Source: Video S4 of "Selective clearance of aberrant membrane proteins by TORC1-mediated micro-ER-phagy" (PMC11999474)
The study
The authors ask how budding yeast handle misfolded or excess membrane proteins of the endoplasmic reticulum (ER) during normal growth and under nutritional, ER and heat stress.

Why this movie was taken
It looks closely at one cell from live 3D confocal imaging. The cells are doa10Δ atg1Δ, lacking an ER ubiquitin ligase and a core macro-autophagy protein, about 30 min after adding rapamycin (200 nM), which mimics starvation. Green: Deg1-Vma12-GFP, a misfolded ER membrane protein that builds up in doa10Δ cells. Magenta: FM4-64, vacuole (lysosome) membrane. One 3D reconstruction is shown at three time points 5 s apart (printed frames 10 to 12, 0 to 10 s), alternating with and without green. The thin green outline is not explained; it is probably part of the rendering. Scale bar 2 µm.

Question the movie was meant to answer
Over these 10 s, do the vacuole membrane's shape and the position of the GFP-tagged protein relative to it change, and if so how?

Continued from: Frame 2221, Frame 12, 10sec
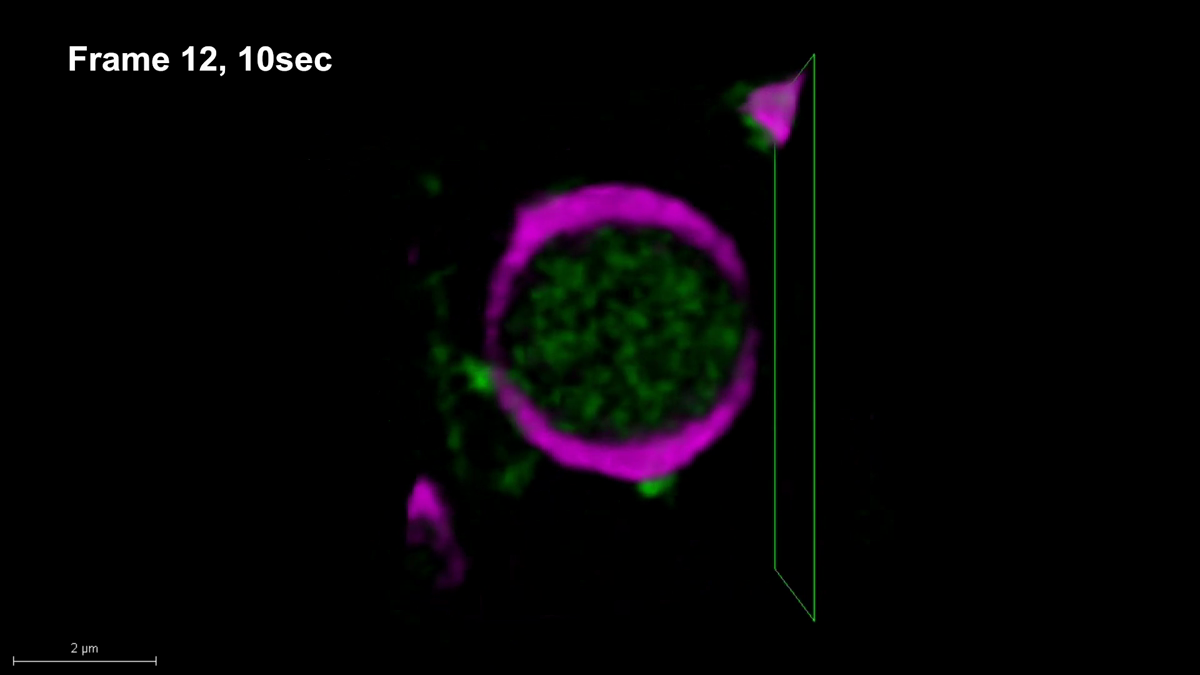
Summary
Without Doa10, this yeast cell keeps Deg1-Vma12-GFP in its ER: the probable nuclear envelope, a strand leaving it, and patches against the vacuole. Rapamycin inhibits TORC1 and mimics starvation, while loss of Atg1 blocks macroautophagy, so direct uptake by vacuole membrane infolding (microautophagy) is one remaining route. In other work, ER whorls formed under ER stress enter the vacuole by invagination without Atg1 [PMC4163648].

At 0 s, FM4-64 outlines one round vacuole about 4 µm across, with dispersed GFP in its lumen. A bright GFP patch lies outside, where the nuclear envelope meets the vacuole. At 5 s, the ER strand is clearer, the flank patch has shifted, and GFP seems in some views to cross the vacuole membrane at the nuclear corner. With GFP hidden, the wall is thin but continuous, so signal overlap and blur explain this better than entry. At 10 s, the nuclear envelope and strand have faded strongly, the lumen less so, and compact spots remain at the junction and flank. Most other changes come from turning or cutting away the reconstruction. A companion movie of the same cell places these as time points 10 to 12 of a longer series in which the lumen gains GFP signal while the ER fades.

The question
The movie answers this partly. Over 10 s, the vacuole stays round and shows no convincing inward fold; the GFP-free views at 0, 5 and 10 s show this best. Its clearest deformation is outward: the membrane peaks by about 0.1 µm beneath the flank ER patch. That patch slides about 0.85 µm along the membrane by 5 s and about 0.6 µm back by 10 s, and the peak follows it. The pale spot's GFP lies within the wall at 0 s but mostly on its outer surface at 5 s. The junction signal stays at its corner, outside but touching the vacuole, while luminal GFP stays inside. GFP seems to reach across the membrane at this corner at 5 and 10 s, and arrowheads in the companion movie point there at 0 s and the two time points before. It is therefore the best candidate entry site, but no GFP is seen moving across. Folds below the resolution, or slow ones, could be missed, because only three time points, axial blur and a truncated volume are available.

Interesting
1. Bright GFP stays at the nucleus-vacuole corner at all three times, even as the nuclear envelope falls to about a third of its 0 s level. Misfolded protein may concentrate at this contact, or ER may simply be stacked there. Confidence is moderate for the position, low for the cause. Removing the tether Nvj1, with a neutral ER marker as control, would test this.

2. Luminal GFP is dispersed and lacks visible surrounding FM4-64, as expected for freed GFP. In the companion movie, the lumen-to-ER ratio rises about 20-fold in the time points before 0 s and keeps rising afterwards, while other cells of the study, of unstated strain or treatment here, keep dark vacuole lumens. This could be rapid delivery without Atg1, but ER bleaching, focus loss and display changes could contribute. Confidence is moderate for the relative rise, low for the route. Raw intensities at fixed display, GFP-cleavage blots, and *pep4Δ* or ESCRT mutants would help.

3. The vacuole membrane peaks toward the flank ER patch and follows it when it shifts. A tether pulling on the membrane could do this. Confidence is moderate that peak and patch coincide, low for the cause, because the peak is smaller than the resolution and only three time points exist. Faster imaging with a contact-site marker would test it.

